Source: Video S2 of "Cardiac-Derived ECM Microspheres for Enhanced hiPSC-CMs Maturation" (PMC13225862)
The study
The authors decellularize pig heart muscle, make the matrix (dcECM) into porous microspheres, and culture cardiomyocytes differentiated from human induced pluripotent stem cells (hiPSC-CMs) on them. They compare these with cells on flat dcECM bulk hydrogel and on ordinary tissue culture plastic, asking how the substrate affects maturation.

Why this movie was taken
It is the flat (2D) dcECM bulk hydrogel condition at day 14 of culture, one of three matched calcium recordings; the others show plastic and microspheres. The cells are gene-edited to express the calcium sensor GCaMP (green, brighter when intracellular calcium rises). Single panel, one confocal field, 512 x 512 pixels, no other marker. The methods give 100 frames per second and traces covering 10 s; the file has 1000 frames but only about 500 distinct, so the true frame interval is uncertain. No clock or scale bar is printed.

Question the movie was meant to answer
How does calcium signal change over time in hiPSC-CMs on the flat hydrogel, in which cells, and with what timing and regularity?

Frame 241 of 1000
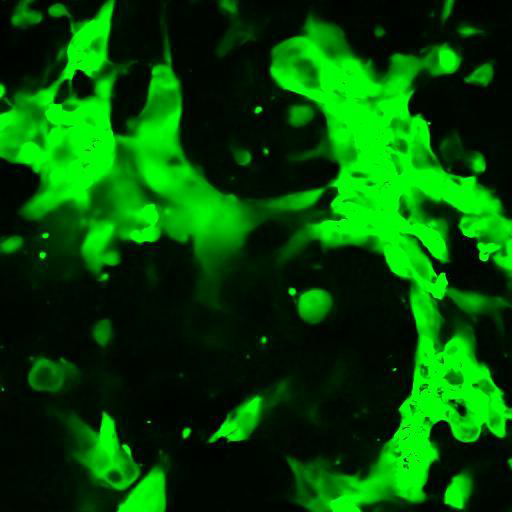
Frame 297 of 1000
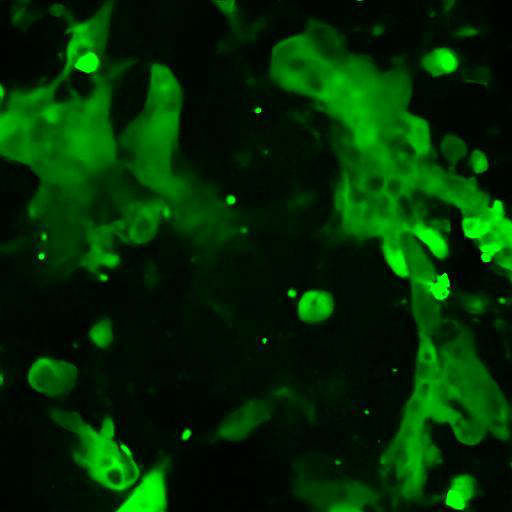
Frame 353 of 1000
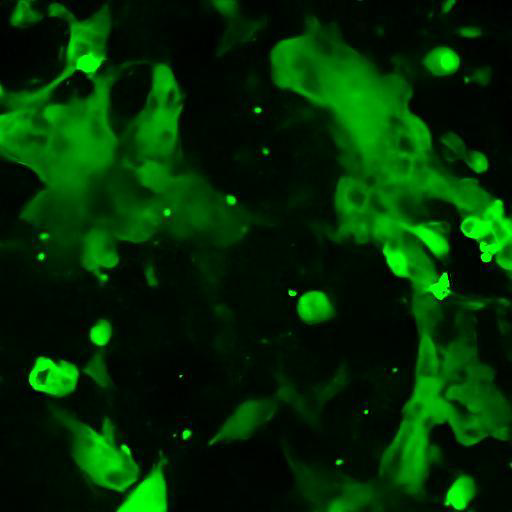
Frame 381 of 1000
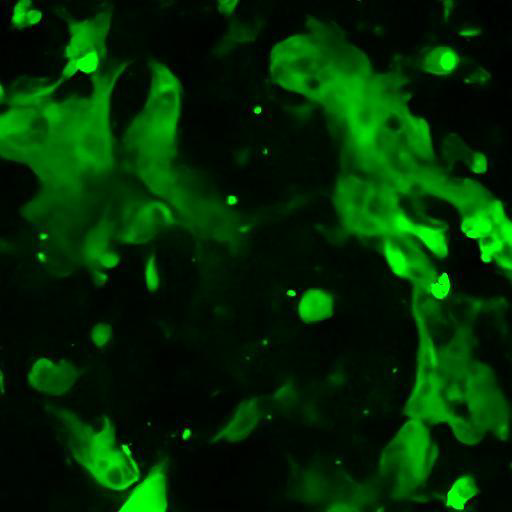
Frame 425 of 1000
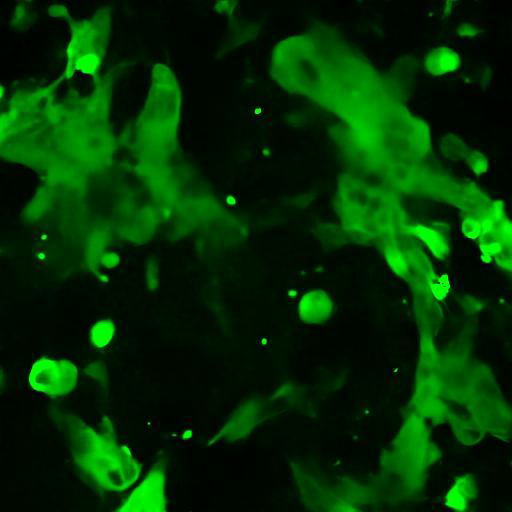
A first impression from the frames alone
The left body rises before the visible bridge that should feed it. At frames 397, 467, 553 and 945 the notes put the left main body well ahead of the process and inner arm tip, although these lie between it and the leading right core; frames 553 and 791 show the arm dimmer than both sides. Scan order does not easily explain this, because the process lies in about the same image rows as the right core. Excitation may therefore reach the left body by a route outside the plane or field, or the bridge may conduct on time but release calcium slowly, as thin or immature cells could.

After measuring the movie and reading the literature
Heart-cell bridge brightens slowly, not demonstrably late
The strip of cells joining two beating heart-cell islands looks late mainly because it brightens more gradually while the left island quickly reaches the display ceiling; in none of 13 beats is the left island seen to start brightening before the strip, and this slow recording cannot show who truly starts first.

Two islands of beating heart cells are joined by a thin process that widens into an arm on the left. The reader saw the left body bright while this bridge was dim, although the bridge should feed it from the leading right core. What the movie cannot test comes first: it has no voltage signal, no cutting, one plane, clipped display data and an unknown scan direction, so the route of excitation is untested.

The appearance is real. In the first bright frame the left body is at a larger fraction of its peak than process, arm tip and mid arm in 13 of 13 beats (0.83 against 0.56-0.57). But the left body is the first to rise detectably above baseline, compared with the process, in 0 of 13 beats; they tie in 12 and the process is first in one. The 10% crossing differs by 0.05 frame, the half-rise by 0.37. Fitted onset differences change sign with the assumed scan direction: process minus left body is +0.08, -0.04 or -0.15 frame, and under full downward scanning the arm does start slightly later (+0.07 to +0.09). What differs robustly is slope: rise constants of 0.9-1.1 frame in process and arm, 0.33 in the left body.

Clipping enlarges this. The left body rests near 120 and plateaus at 248 of 255. Doubling and clipping the process moves its half-rise 0.38 frame earlier, and the left body then leads in only 3 of 13 beats; the arm tip, however, stays behind in 11. Using only unsaturated pixels the gap to the process shrinks from 0.27 to 0.11, yet the left body still leads in 11 of 13 beats (78 pixels, beside bright tissue). The upper arm, equally bright at rest, is slow too. So clipping explains much, not all. Relative to resting signal the bridge is ahead.

Beat intervals match the paper's Fig. 4C hydrogel trace (r=0.98), giving 134 ms per frame rather than the 10 ms of the Methods. Delays of milliseconds between linked cells cannot be resolved. In the plastic movie a dim bridge is ahead of its island in 17 of 22 beats and never clearly behind, so the pattern does not repeat.

The source paper shows only pooled kinetics. Less mature behaviour at edges and in small islands is known. I judge the claimed order an artefact of comparing brightness fractions under clipping and slow sampling. A modest slower rise in this one bridge and arm remains; whether it is slow calcium release, focus or motion is untested.

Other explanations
(a) Excitation reaches the left body by an unseen route before the bridge: about 5%. For: single plane; arm onset +0.07 to +0.09 frame under full downward scan only. Against: 0/13 left-first detections; zero or reversed order under other scan settings; nearly row-matched lower left body does not precede the process.
(b) Right-to-left conduction through the bridge: compatible with the main explanation, about 60% as the route, not demonstrated. For: fitted right-core onset precedes the left body under each scan setting; right core B is detectably earlier in 3/13 beats, equal in 10. Against: no resolved gradient along process, arm and body.
(c) Clipping alone, identical kinetics everywhere: about 10%. For: clip test. Against: unsaturated pixels still differ in 9-11/13 beats; upper arm.
(d) Row-scan timing as cause of the t50 gap: about 3%. Lower left body, in nearly the same rows, still shows the gap in 13/13.
(e) Focus shift, contraction, partial volume, smoothing: contributory, cannot be excluded for the remainder. Texture changes between frames; dim rims lag along most tissue edges.

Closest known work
Nearest: PMC5363803 (passages opened). Same: hiPSC-CM kinetics depend on island size and position; small islands have weaker calcium and slower voltage upstroke, edge cells less myofibril banding. Differs: separate patterned islands, no thin bridge. Left as new: only a slower calcium rise in one bridge and arm, one field, cause untested.
PMC13628578 (opened): frames of 10-20 ms cannot resolve waves above about 10 cm/s over 1.5 mm. Differs: voltage, chips.
PMC6610482 (opened): excitation mapped through a narrow hiPSC-CM isthmus, delay or block at fast pacing. Differs: optical mapping resolves the passage.
PMC3123623 (opened): delays of 0.7-11 ms between cardiomyocytes linked by fibroblasts. Differs: electrodes; below one frame here.
PMC3069979 (opened): hiPSC-CM calcium handling; retrieved passages gave no spatial delay.
PMC13225862: source.

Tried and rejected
Joint fit failed for two ROIs, replaced by strips, where one strip (x240) was late at -0.19. Per-pixel maps used downward scan correction only. Clip script crashed at an extreme gain after the needed output, rerun. Straight-line foot estimate unstable, discarded. Video S3 spectra unused. No exact duplicates among the 500 kept frames. Six searches found no matching report.

